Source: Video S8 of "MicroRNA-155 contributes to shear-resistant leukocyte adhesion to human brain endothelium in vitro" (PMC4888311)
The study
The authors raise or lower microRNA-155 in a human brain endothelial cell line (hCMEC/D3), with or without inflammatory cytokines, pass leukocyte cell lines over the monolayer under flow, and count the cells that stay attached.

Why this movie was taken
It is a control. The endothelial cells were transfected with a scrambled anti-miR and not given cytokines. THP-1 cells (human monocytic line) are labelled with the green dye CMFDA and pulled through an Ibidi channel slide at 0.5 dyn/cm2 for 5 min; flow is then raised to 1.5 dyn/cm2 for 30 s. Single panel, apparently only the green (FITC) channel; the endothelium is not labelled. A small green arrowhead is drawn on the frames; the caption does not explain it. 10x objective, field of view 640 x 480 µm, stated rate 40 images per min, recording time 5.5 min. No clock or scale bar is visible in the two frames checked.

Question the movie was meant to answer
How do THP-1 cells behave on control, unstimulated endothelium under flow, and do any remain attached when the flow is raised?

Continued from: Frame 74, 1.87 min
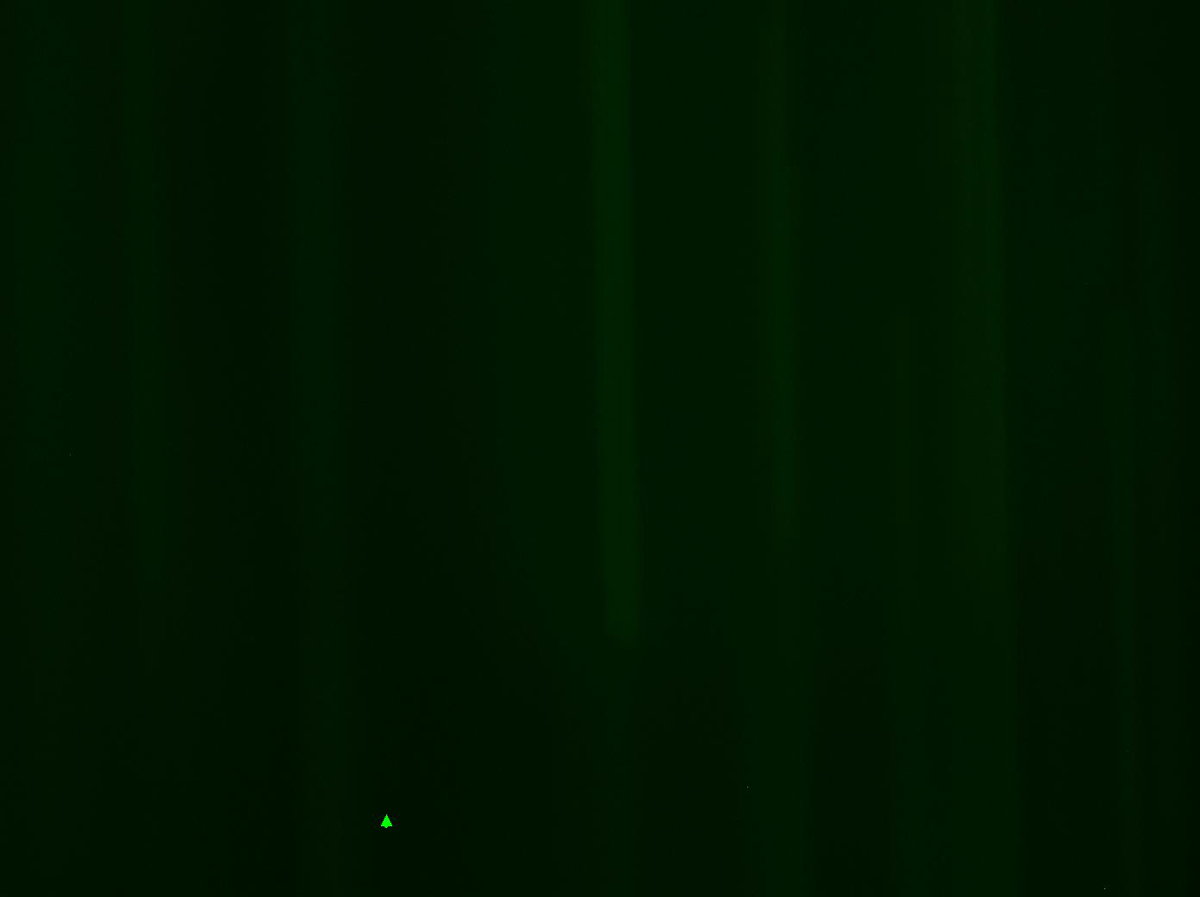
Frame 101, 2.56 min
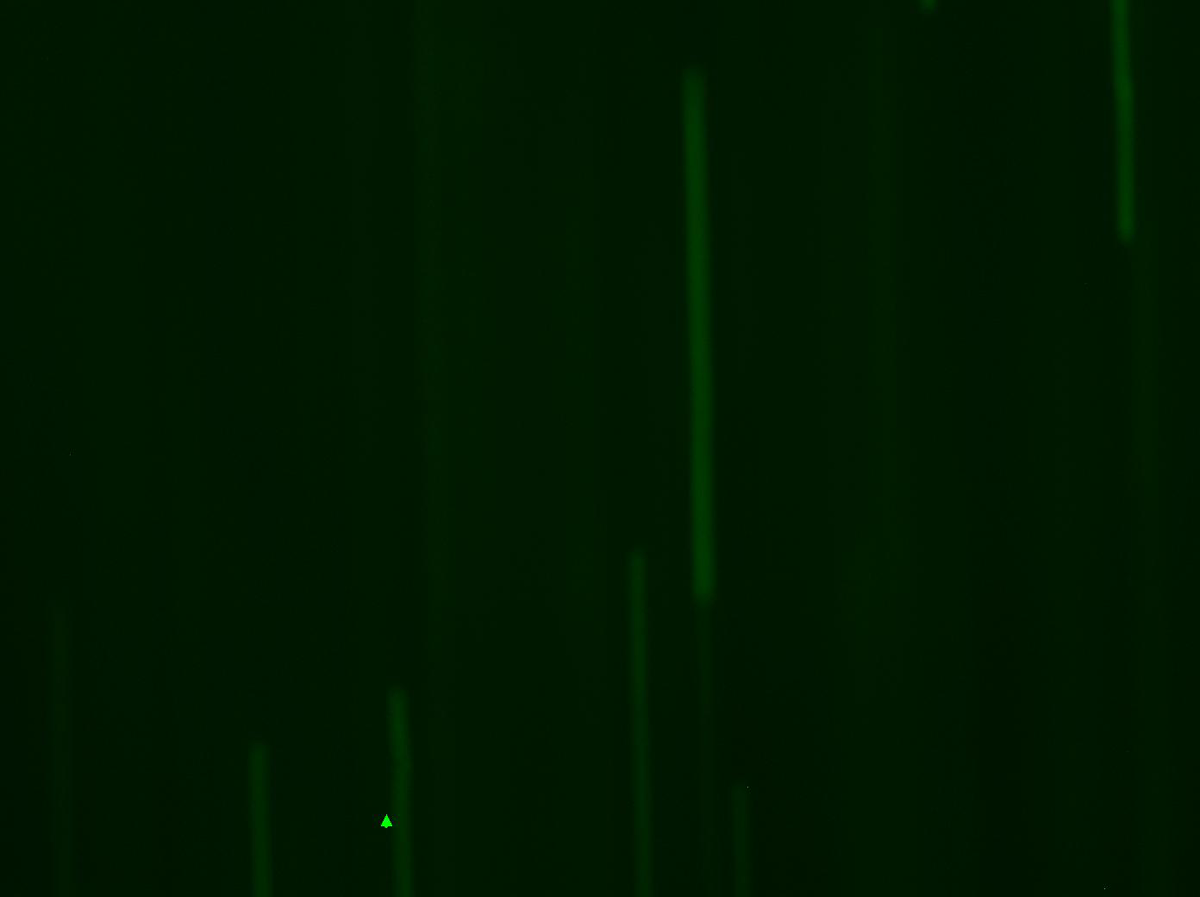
More THP-1 cells are now travelling close to the endothelium, yet none is captured. Broad, faint CMFDA bands dominate until about 2.20 min. From 2.33 min, narrow streaks multiply, and by 2.56 min about six roughly cell-wide ones cross the field. This supports the prediction that slower, near-wall cells would arrive later, probably helped by settling. A denser suspension may contribute, but would not by itself explain the shift from broad to narrow streaks.

The sharpest cell leaves an evenly bright streak about 280 µm long that begins and ends within the field, so it moved at roughly 180 µm/s or more. That is still too fast for typical rolling and fits free drift just above the wall; its even brightness shows no pause. The other streaks are mostly cut by the field edge, so they give only minimum path lengths.

No streak or cell body persists in place, so different cells are passing. With more cells near enough to touch, the lack of arrest now gives somewhat stronger evidence for low ligand display.

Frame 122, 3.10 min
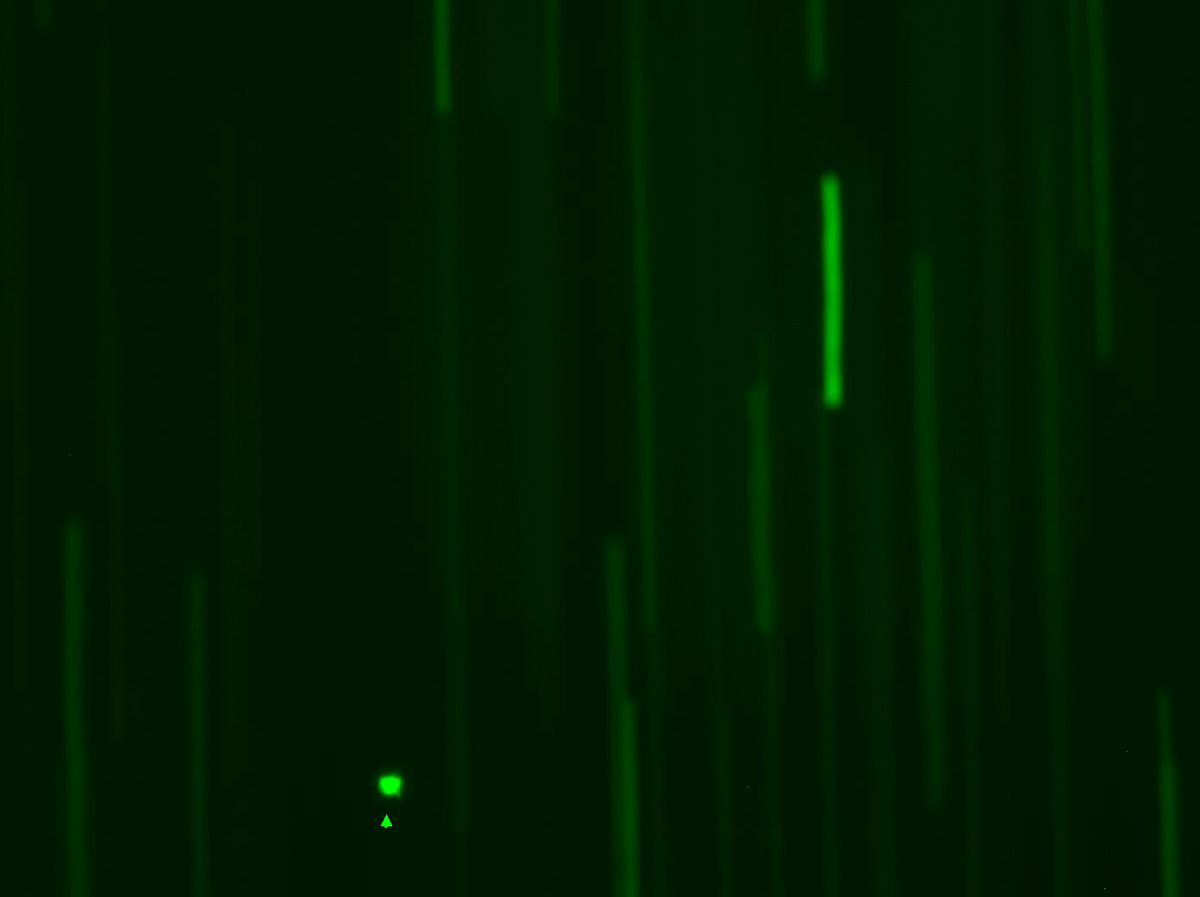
The unstimulated endothelium has captured its first THP-1 cell, so adhesion is rare here but not absent. The cell arrives between 2.66 and 2.69 min, beside the drawn arrowhead, which probably marks it. It appears as a compact CMFDA-filled body about 12 µm across. It shifts about 2.5 µm sideways across the flow, mostly in its first 10 s, then stays put through 3.10 min; it may be settling onto its bonds, though slight stage drift would look the same. Selectin tethers usually break within seconds, so holding for about 25 s at 0.5 dyn/cm2 suggests firmer, multi-bond adhesion, probably through integrins and basal ICAM-1 or sparse VCAM-1. No rolling along the flow is seen, but a brief slowing between images could be missed. As the monolayer is unlabelled, attachment to exposed substrate in a gap is also possible.

Elsewhere, a cell at 2.97 min pauses within its path, leaving a bright spot, and is gone 1.5 s later, probably a momentary tether. About a dozen other cells cross at 3.10 min without stopping. The brightest covers about 125 µm, at least 75 µm/s, and probably skims the wall. One arrest among many close passes still fits few adhesion sites; bond strength awaits the higher shear.

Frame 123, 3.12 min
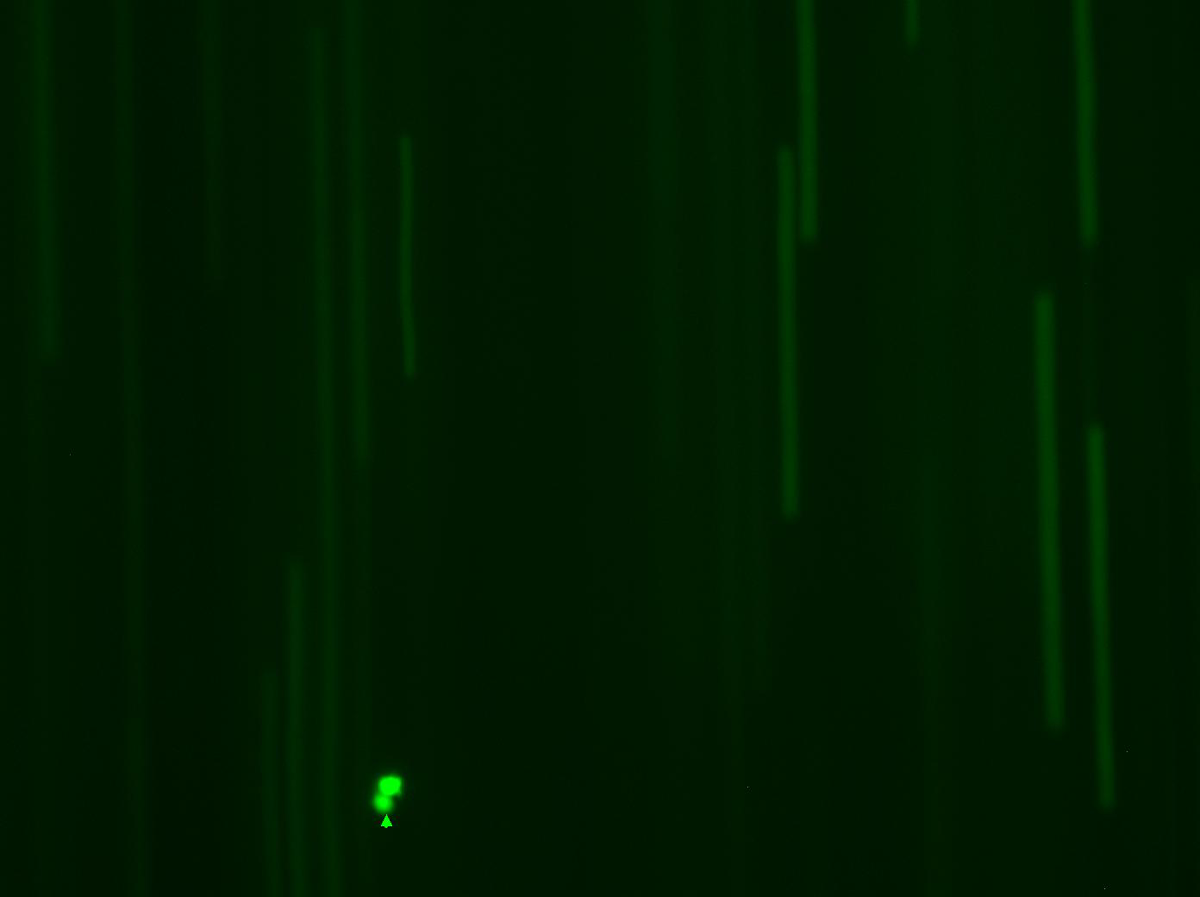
A second THP-1 cell has stopped against the first, so the capture site now holds two cells. Within about 1.5 s, a rounded, CMFDA-filled body about 10 µm across appears in contact with the adherent cell, their centres about 10 µm apart and roughly in line with the flow. The first cell keeps its place and size, so it has not divided or shed a large piece.

Primary monocytes can catch one another through L-selectin and PSGL-1, but THP-1 cells have been reported to lack their own L-selectin (PMC6774396), so that route is unlikely. An adherent cell also alters the flow beside it: in another flow chamber, an adherent neutrophil caught passing tumour cells on its downstream side, and touching cells felt less drag (PMC3281875). Such shelter could act here, as could a local patch of endothelial ligand or exposed substrate. The newcomer leaves no streak leading to its position, so it probably arrived between exposures. One image cannot separate a brief tether from firm adhesion.

Other cells still leave streaks of about 130-230 µm without stopping, including any near-wall ones. Two cells at one spot are therefore not clearly two independent captures, and the endothelium overall still appears poorly adhesive.

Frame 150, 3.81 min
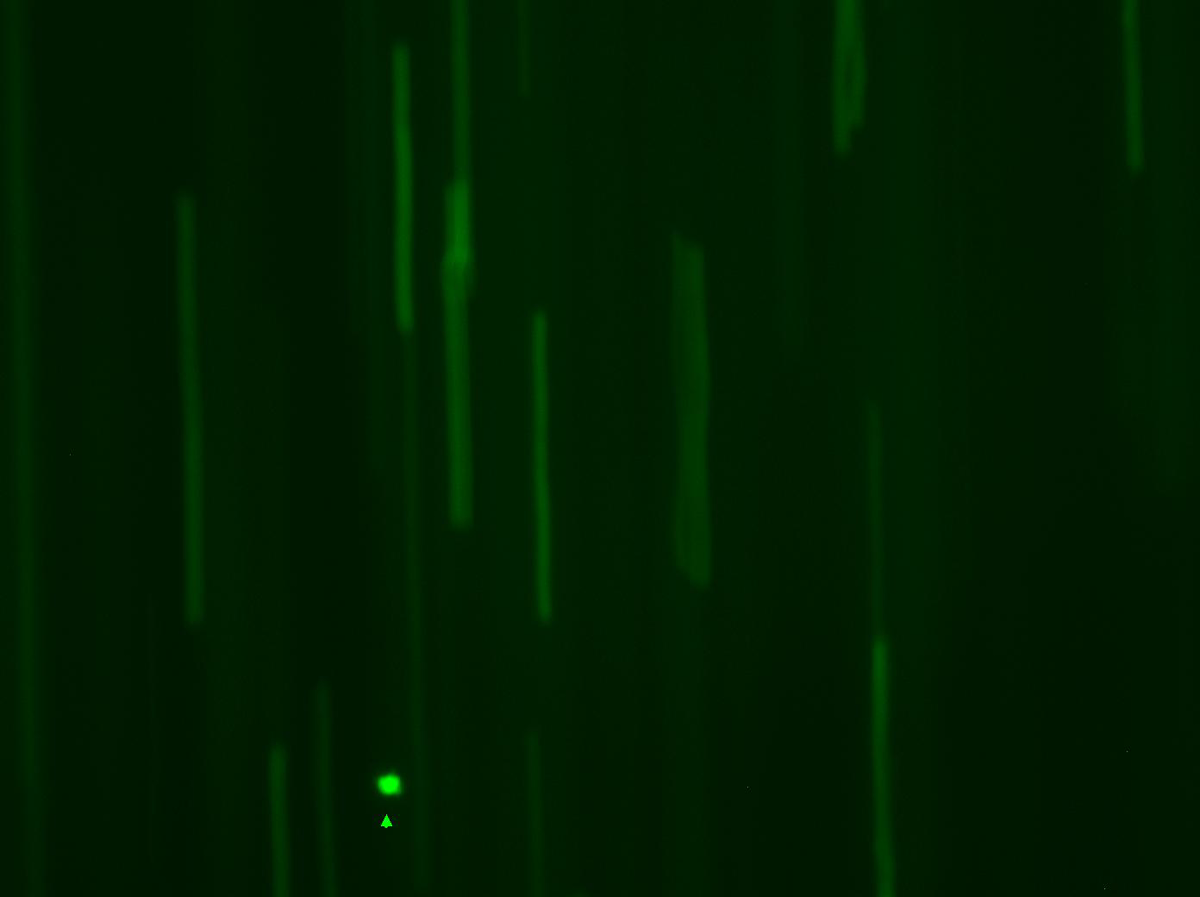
Brief capture is now clearly separated from firm adhesion: the first THP-1 cell holds its place through 3.81 min, over a minute after arriving, whereas every other cell that stops lets go. The cell touching it at 3.12 min is still there at 3.15 min; by 3.17 min it is probably the cell about 55 µm further along the flow, and it is then gone. Another lies against the anchored cell's flank by 3.33 min, holds for about 5 s, and swings round it by 3.48 min. It creeps away at about 1.4 µm/s, then at 6-9 µm/s, and is gone by 3.63 min. Its drift shows that it had swung to the downstream, sheltered side before its bonds gave way.

The endothelium also tethers cells without a captured neighbour. One stops elsewhere at 3.30 min and is gone 1.5 s later. Another is caught at 3.56 min and translocates about 120 µm downstream in about 6 s, at roughly 7-38 µm/s, within the rolling range, before tearing loose at 3.66 min. Other cells streak past normally meanwhile, so bonds, not slower flow, held it. Unstimulated endothelium probably offers enough ligand for tethering and rolling, but rarely enough for firm, integrin-supported arrest.

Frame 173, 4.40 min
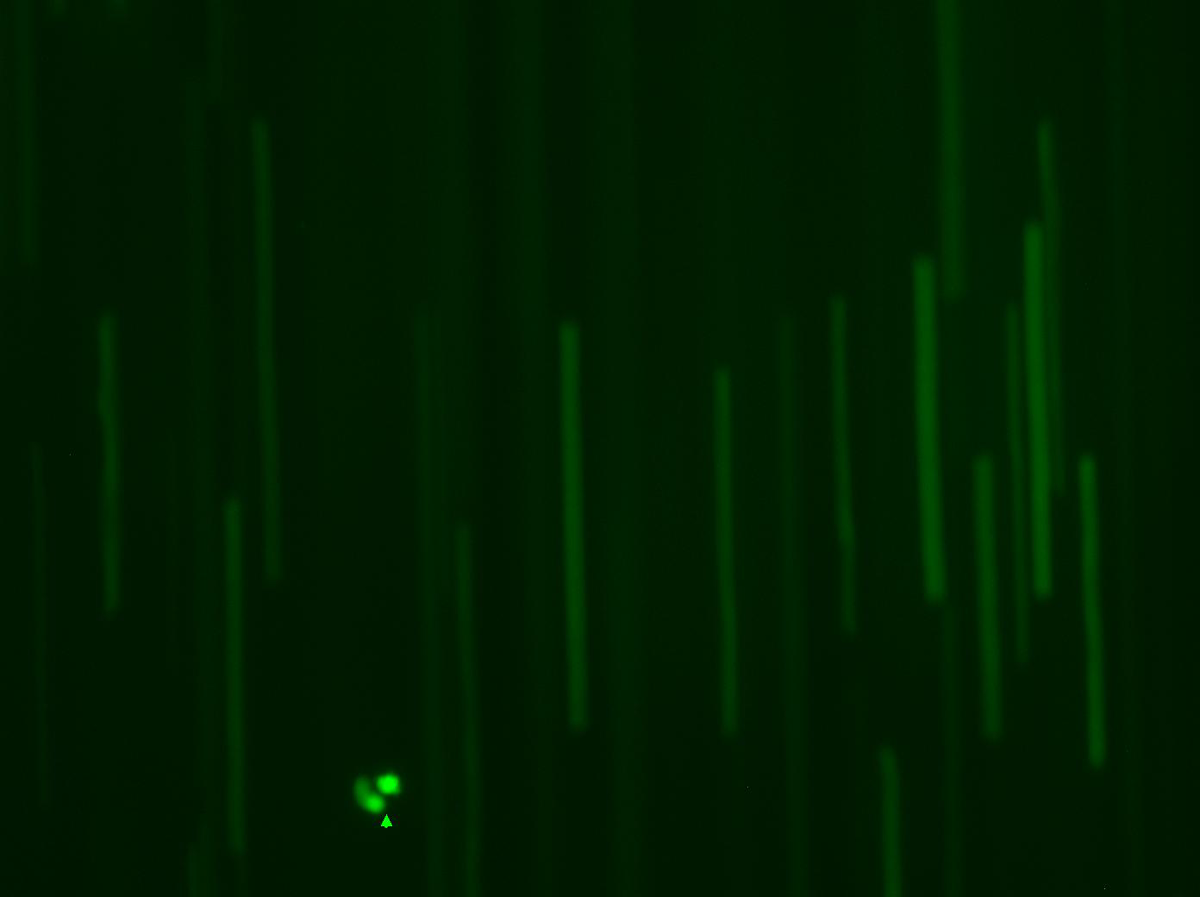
The first captured THP-1 cell stays firmly attached, while others that strike it make only loose contact. The anchored cell has kept its place for about 1.7 min under 0.5 dyn/cm2. Its rounded outline, about 11 µm across, gives no sign of spreading or crawling.

At 4.27 min a cell runs along the flow straight into it and leaves a trail that continues on the far side, so it passed over or around without being kept. At 4.40 min a curved CMFDA shape hugs it: a bright, round end joined to a fainter tail, both about 12 µm from the anchored cell's centre, with the bright end on the downstream side. This is probably one cell sliding some 10 µm around its neighbour during the exposure and lingering in its lee, much as the earlier cell did between 3.33 and 3.48 min. A collision alone could do this, or weak bonds that loosen and reform. Two cells, one less in focus, could look similar. One image cannot show whether it will stay.

About a dozen others pass, many leaving streaks of 150–220 µm, roughly 100 µm/s or faster. No independent lasting arrest appears elsewhere, so adhesion remains rare despite many close passes.

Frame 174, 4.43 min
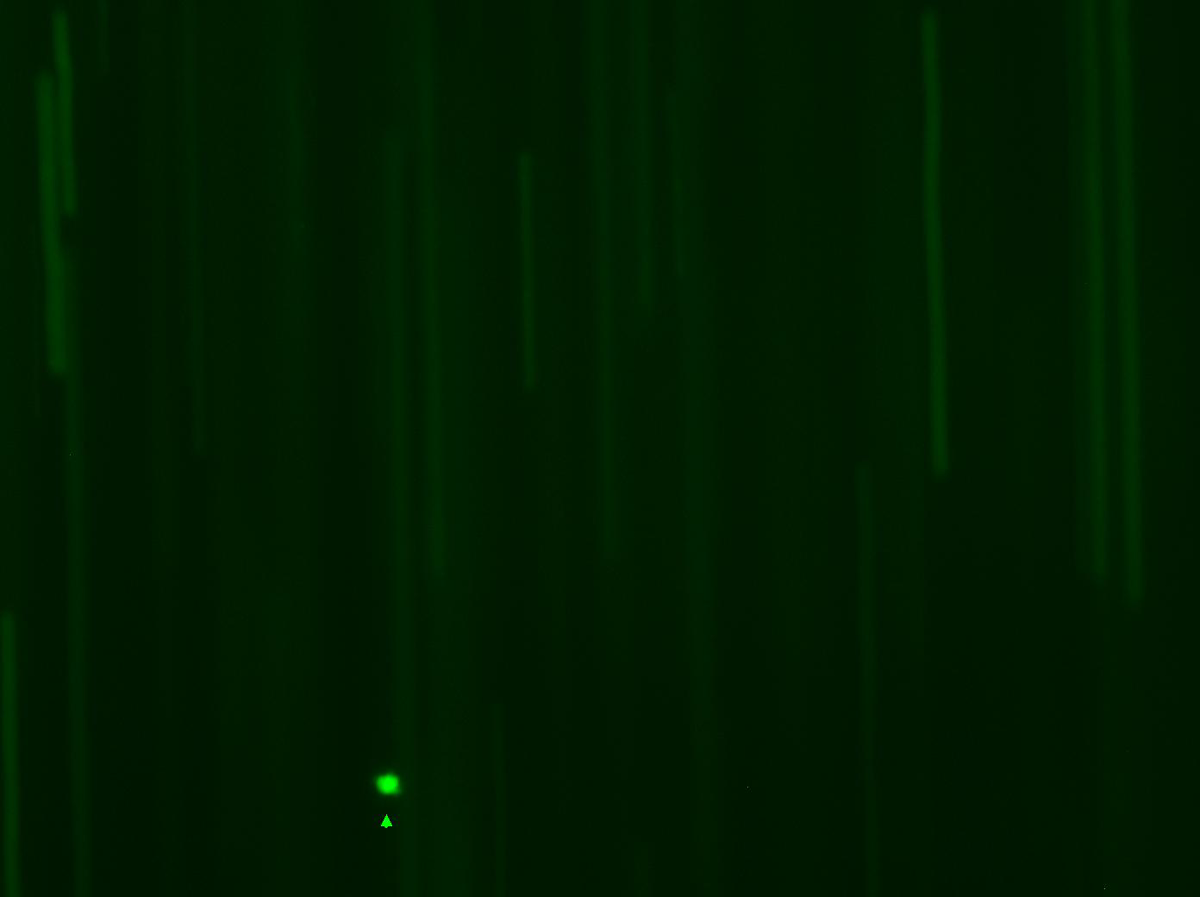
The newcomer has let go within about 1.5-2 s, while the THP-1 cell it touched remains anchored, so this was another fleeting contact. The CMFDA-filled body and its tail beside the anchored cell are both gone, as expected if the cell merely slid round its neighbour, or if a few short-lived bonds gave way before integrins could reinforce them. Its departure was not caught, so release from the neighbour cannot be separated from release from the endothelium.

The collision and loss did not displace the anchored cell, which keeps its position and compact outline, evidence that its own attachment is much stronger. Fewer bright near-wall cells pass now, but streaks of roughly 120-250 µm persist, giving no sign of a threefold rise in flow. Firm adhesion is still limited to one cell.

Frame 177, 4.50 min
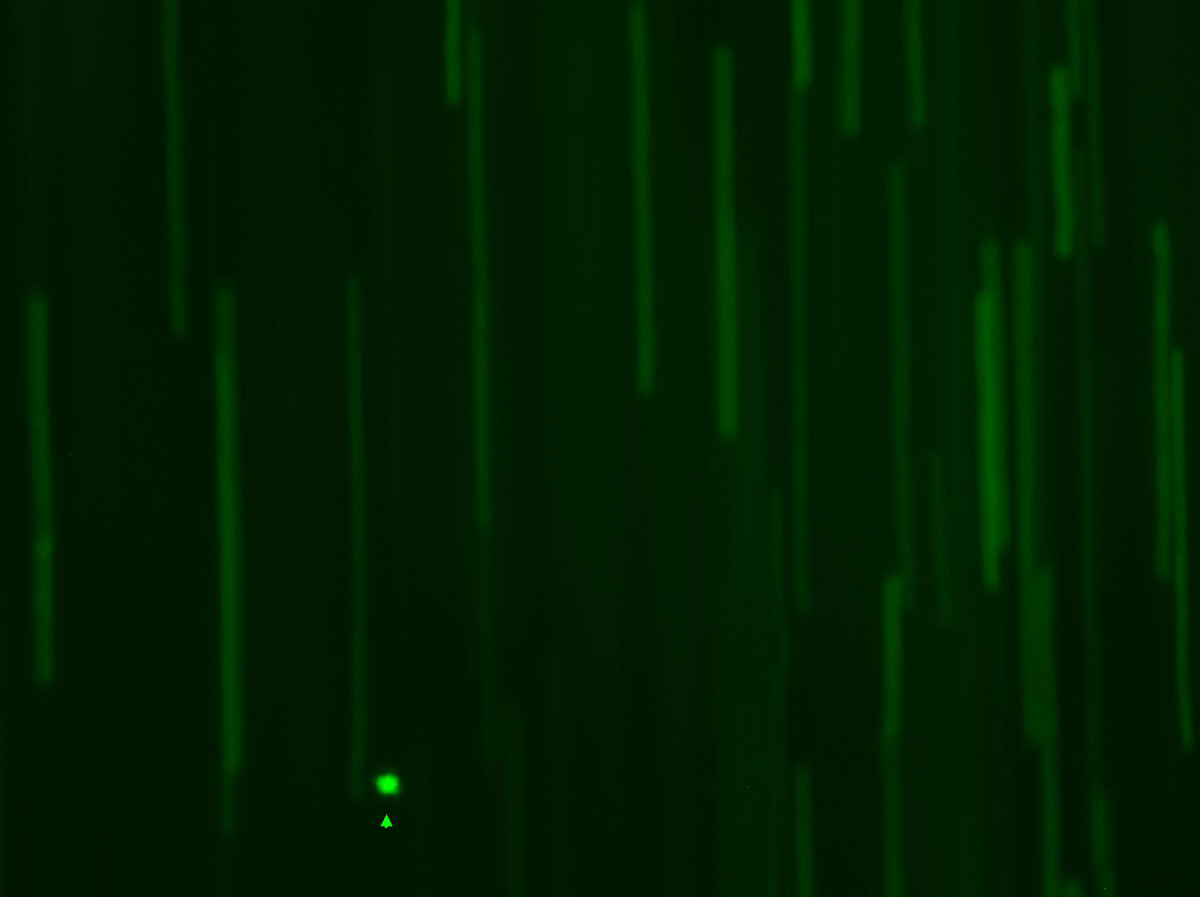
A dense group of THP-1 cells now passes close to the endothelium, but none is firmly captured. After only a handful of bright near-wall cells in each of the preceding images, about twenty roughly cell-wide CMFDA streaks appear at 4.50 min, most likely because the suspension arrives unevenly. Complete streaks are mostly about 100-280 µm long, giving no clear sign that shear has been raised.

A few streaks, at 4.48 and 4.50 min, contain a brighter spot. A cell held there for a fraction of a second by one or a few bonds would produce this, but so would two overlapping paths. No stationary body remains at the 4.48 min spot in the next image, so any tether there failed within seconds.

The anchored cell stays compact and in place after about 1.8 min, and a cell running within about 15 µm of it shows no sign of capture. More encounters without more arrests suggest that scarce firm-adhesion sites, rather than cell supply, limit adhesion.

